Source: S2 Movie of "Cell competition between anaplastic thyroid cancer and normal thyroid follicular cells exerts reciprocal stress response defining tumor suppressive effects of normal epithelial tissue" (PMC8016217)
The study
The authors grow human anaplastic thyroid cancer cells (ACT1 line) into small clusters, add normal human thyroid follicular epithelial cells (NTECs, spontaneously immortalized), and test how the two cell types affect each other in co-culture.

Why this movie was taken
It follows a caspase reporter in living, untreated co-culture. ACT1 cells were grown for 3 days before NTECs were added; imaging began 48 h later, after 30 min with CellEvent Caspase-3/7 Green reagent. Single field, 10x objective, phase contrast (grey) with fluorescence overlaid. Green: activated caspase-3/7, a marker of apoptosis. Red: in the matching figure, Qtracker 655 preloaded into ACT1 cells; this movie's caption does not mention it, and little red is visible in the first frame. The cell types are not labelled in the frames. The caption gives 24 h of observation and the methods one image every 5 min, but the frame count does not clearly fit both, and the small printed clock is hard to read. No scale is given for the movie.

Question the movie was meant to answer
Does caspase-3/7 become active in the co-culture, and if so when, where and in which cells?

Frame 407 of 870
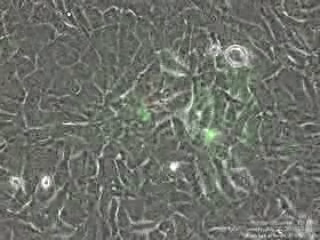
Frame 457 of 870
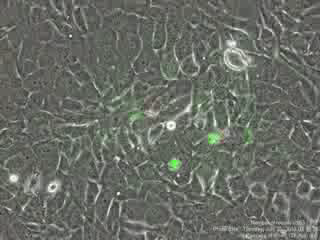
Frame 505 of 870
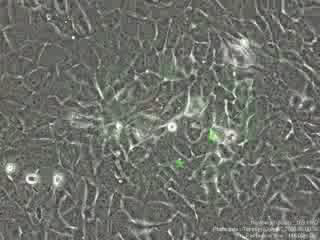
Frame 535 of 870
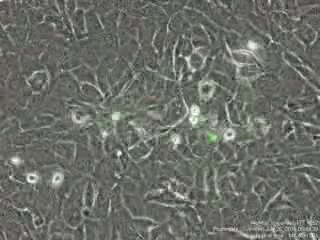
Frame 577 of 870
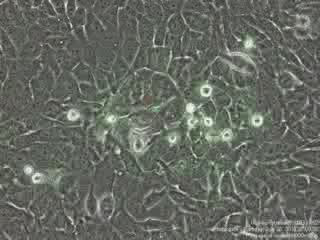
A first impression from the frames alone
Sheet cells form a radial, aster-like array around the island's dying flank. Seen: after the flank signal peaks and condenses (about 373-422), straight bright borders of surrounding cells point toward one place beside the island. The pattern is clear at 447-577 around a small bright body and can still be recognised late. The notes describe the island shrinking but not this radial order. Known: in other epithelia, neighbours elongate toward an apoptotic cell and close the space by actomyosin contraction or crawling. Here the pattern lasts many hours, longer than a typical single extrusion, so it may mark sustained traction or a lasting contraction centre.

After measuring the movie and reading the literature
Normal cells point at a spot beside cancer
In one filmed field, normal thyroid cells beside a small cancer cluster lined up like spokes around one spot at its edge for several hours, but 16 other death sites in the movie showed no such spokes, so the cause is unknown.

What failed comes first. If dying cells by themselves drew neighbours into spokes, other caspase-positive foci should show them. Of 18 bright foci scored, only two exceed the 95th percentile of random sites in the wide ring, and both lie beside the existing array; 0 of 16 independent foci grew one. Timing cannot separate cause from effect, because order and green correlate at every lag. The movie holds no force or actin signal.

The array itself is real, once. I measured border orientation and asked, for every centre, how strongly surrounding borders point at it. In 7 of 7 windows from frame 385 to 673 the best wide-ring centre lies within about 11 pixels of (107,116), at the island's left margin. At its peak the score is 0.52; none of 239 random sites exceeds 0.28, and 11 of 12 directions take part. It is strong from about 381 to 567, roughly five hours on an inferred time scale. Other measurements limit this. The second movie reaches 0.46 at the apex of its cancer cluster, only 6 of 12 directions take part at 385, and distant spots match the array from about 721.

The first reading put the centre in the wrong place. The bright flank body is about 37 pixels away, and order around it never exceeds 0.06. Within this movie, order is already rising while the flank signal rises, before its peak at 361-373, but early values fall inside the second movie's range. A dim green patch near the centre brightens at 217-241, and small bright bodies appear there from about 505.

My leading account, at about 40%, is closure over several cells lost at that spot. Longer borders around a dying cell are known, and tension in them reportedly falls, so straight spokes do not show traction. Inward motion is within the range of other centres. Crowding, and a retracting cancer-cell protrusion or contraction centre, each remain about 25%.

Fig 4B and C print the spokes without describing them. The text mentions raised anisotropy, read as compression, while S12 shows cells mostly along the border. Fan-like groups in S15, where no apoptosis occurs, hint that death may not be needed, but I did not measure them. Nearest opened papers are PMC8789724, PMC7810754 and PMC8478414. What remains new is one measured array at one margin, of modest interest.

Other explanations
1. Crowding of normal cells against the island (about 25%). For: authors report crowding and increased anisotropy at the border. Against: S12 cells mostly run along the smooth border by eye; here one point, not the whole rim, is the centre.
2. Spokes toward a retracting ACT1 protrusion or a lasting contraction centre (about 25%). For: outlasts the bright flank signal, unlike the other 16 foci; the island seems to narrow on that side by eye. Against: inward flow weak; no force or actin data.
3. Response to the bright flank corpse itself (<5%). R around it never above 0.06.
4. Chance alignment in a sheet of elongated cells (about 5%). Against: beyond all 239 random sites. For: one example, S1 reaches 0.46.
5. Compression or overlay artefact (about 1%). Visible in the cleaner Fig 4 panels.

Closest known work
Nearest: PMC8789724 (opened, passages), review: junctions orthogonal to an apoptotic cell lengthen during extrusion while their tension falls. Same geometry; differs in being about single apoptotic cells, not a cancer-cluster margin.
PMC7810754 (opened, passages): MDCK neighbours close over a dying cell by lamellipodia and purse-string, with tensed radial cables. Same class; differs in scale.
PMC8478414 (opened, passages): confined fibroblasts align radially over 48 h, needing contractility and adhesion. Lasting radial order without death; differs in confinement.
PMC8016217 (source, opened, passages).
PMC10112887 and PMC8137148 (search openings only): extrusion at orientational defects in a model; mechanical competition model.
Left as new: a measured, hours-long, several-cell radial array at one point of one cancer-cluster margin.

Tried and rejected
Spokes as a general response to caspase-positive cells: 0 of 16 independent foci. Flank body and right-hand body as centres: no radial order. Lead or lag of order against green: uninformative. Flow sink: within the spread of other centres. S1 repeat: cluster apex. 'Array exists before any death': R is near 0 at 97-217, though early onset is uncertain on S1's scale. Printed clock: illegible. Searches for radial arrays at competing-cell borders: no match.

